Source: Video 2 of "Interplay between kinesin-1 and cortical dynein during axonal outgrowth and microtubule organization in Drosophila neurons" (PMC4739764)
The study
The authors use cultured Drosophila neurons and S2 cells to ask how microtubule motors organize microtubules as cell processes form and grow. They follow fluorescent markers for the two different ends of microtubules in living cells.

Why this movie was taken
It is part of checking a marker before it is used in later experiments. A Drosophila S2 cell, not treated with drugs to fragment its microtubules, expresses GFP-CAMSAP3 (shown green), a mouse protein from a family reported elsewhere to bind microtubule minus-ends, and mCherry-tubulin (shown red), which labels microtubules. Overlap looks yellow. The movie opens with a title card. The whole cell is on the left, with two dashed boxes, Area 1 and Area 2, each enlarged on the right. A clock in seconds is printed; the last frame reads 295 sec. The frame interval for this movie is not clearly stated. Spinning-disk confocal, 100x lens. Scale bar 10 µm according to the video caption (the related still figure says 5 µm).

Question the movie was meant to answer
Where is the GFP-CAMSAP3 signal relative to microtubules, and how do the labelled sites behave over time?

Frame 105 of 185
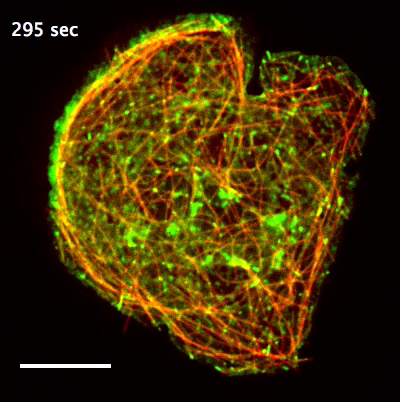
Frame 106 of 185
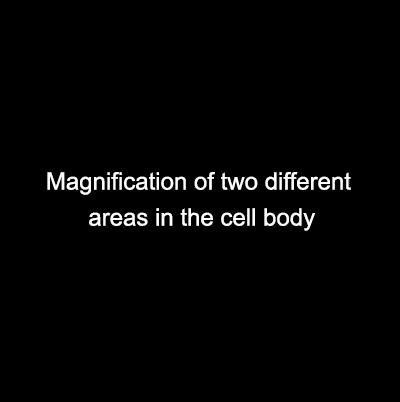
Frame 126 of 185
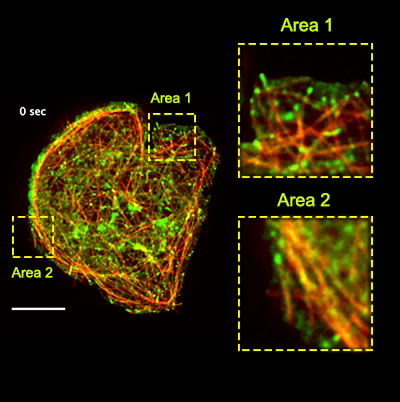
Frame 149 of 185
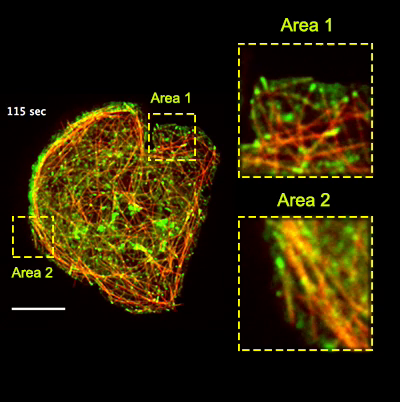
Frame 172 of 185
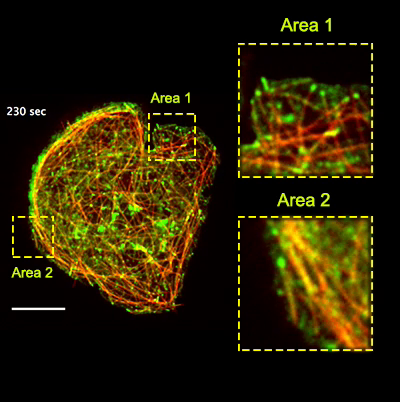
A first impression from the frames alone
CAMSAP3-tipped microtubule is drawn inward from the cell edge, the direction expected for cortical dynein acting on a minus-end-out microtubule. Seen: the outward tip and its small CAMSAP3 dot retreat together in steps, about 0.9 µm by 85 s (scale bar taken as 10 µm). The dot brightens, then stays at the cell edge to 295 s. Established: cortex-anchored dynein walks toward the minus end, so it would move the filament plus-end first, taking an outward-facing minus end into the cell. Inference: this may be an example, in a cell without processes, of dynein removing minus-end-out microtubules. Membrane retraction, kinesin sliding along a neighbouring microtubule, or shortening at the marked end could look the same.

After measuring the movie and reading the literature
One marked microtubule tip retreats to cell edge
In one fly cell, one microtubule poking past the cell edge pulled back by less than a micrometre with a minus-end marker at its tip, but the inner part of the filament did not visibly move, so this is not good evidence that the motor dynein dragged it inward.

The claim that dynein drew this filament inward is not tested by the movie: there is no motor knockdown, lattice mark, polarity mark or membrane dye in this view. What follows is one event in one cell.

A thin tubulin filament crosses the left margin of the S2 cell and pokes past the flat edge, with a faint CAMSAP3 dot at its tip. Over 85 s tip and dot go inward together, the dot brightens, and it then stays at the edge. The dot moves from x 267 to 283 inset pixels, about 0.9 µm with a 10 µm bar or half that with a 5 µm bar. It slips outward twice, by about 2 px at 30-50 s and about 4 px after 90 s. Drift is about 1 inset px and no frames repeat. Dot green roughly triples while red there stays level, so focus alone is unlikely.

If the whole filament were pulled in, its inner features should move too. The inner red and green profiles shifted by about half a pixel while the tip went 6-9 px further in, and by -0.5 px in the early phase when it moved about 7 px. Artificial shifts of 3-9 px were recovered. On the shortest segment the fit is looser, -0.5 to 1.5 px, and the crossing bundle may set the profile. The dot also stops at the margin. One of two spikes without a CAMSAP3 tip also shortened, so this behaviour needs no minus-end-out geometry.

Several results count against my preferred reading, shortening of the end. The other CAMSAP3-tipped spike kept its tubulin length, though its green end moved back. Red contrast just inside the crossing filament faded from 27 to 9, so the filament may have tilted or been lost beyond the dot, leaving the dot behind. The authors report no shrinkage at marked ends in this video. In favour of dynein, large excursions of margin spots were more often inward (10 against 3 of 425 tracks), but the creep of the edge is not corrected. I therefore give shortening only about 42%, spike collapse or tilt 23%, a separate or abandoned dot 15% and dynein 10%.

The paper shows this region as a still and does not report the movement. Its dynein evidence comes from processes, with RNAi controls, and its model has dynein slide microtubules along the membrane before processes form. The idea is the paper's own; the new part is a single small retreat whose cause is open.

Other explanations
1. Local spike collapse, bending or tilting out of plane (about 23%). For: the tip starts outside the general edge and ends flush with it; inner red fades; the edge below creeps inward. Against: by about 105 s the haze edge moves only 270.4 to 271.4 above and 273.3 to 275.7 below, less than the tip. No membrane marker.
2. The late bright dot is a separate cortical CAMSAP3 spot, or was left at the margin when the filament was lost (about 15%). For: the dot brightens several-fold and persists while inner red fades from 27 to 9. Against: dot and red tip move together from 0 to 75 s.
3. Cortical dynein sliding the whole filament plus-end first (about 10%). For: direction; a raw inward excess of large margin-spot excursions, 10 against 3, uncorrected for edge creep; dynein dependence of minus-end clearance in processes. Against: no translation detected inside, two outward reversals, the dot stops at the margin, and the paper's model allows cortical dynein only sliding parallel to the membrane at the initiation stage.
4. Kinesin-1 sliding or a tug-of-war (about 7%). For: bidirectional movement. Against: same unshifted inner segment.
Unexplained or mixed: about 3%.
Drift, duplicated frames and bleaching are excluded (mean red 115.7 to 118.3).

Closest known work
Nearest: PMC4739764 (source, opened). Same cell and marker; dynein-dependent inward movement of CAMSAP3 ends, in processes, over minutes, with RNAi controls. What is left as new is only this one unreported, sub-micrometre tip retreat at a process-free margin.
PMC8896832 (opened): cortical dynein glides microtubules, and Patronin-marked ones move, in the fly germline, about 140 nm/s through ring canals; a different site and much faster.
PMC9550224 (opened): in fly axons short minus-end-out microtubules are prone to depolymerise and/or be moved inward by dynein; neurons, EB1 comets.
PMC10940162 (opened): CAMSAP3 decorates and stabilises growing minus ends in vitro; no retraction at a cell edge.

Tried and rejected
Focus or tilt as sole cause of dot brightening (tip red does not rise with green between 15 and 65 s). Drift, duplicate frames, bleaching. Membrane-first retraction along the whole flank (edge moves much less in the same period). Dot-width calibration of the scale bar gave invalid negative values and was discarded; one red spike of 2.6 px weakly favours 10 µm. Radial kymograph at contour position 1483 was too noisy to use; positions 662 and 678 drift inward by about 1.5 and 3.5 px without correction for edge creep. Searches for earlier S2 sliding and Patronin papers gave no closer open paper. One script failed on a syntax error and was rerun.

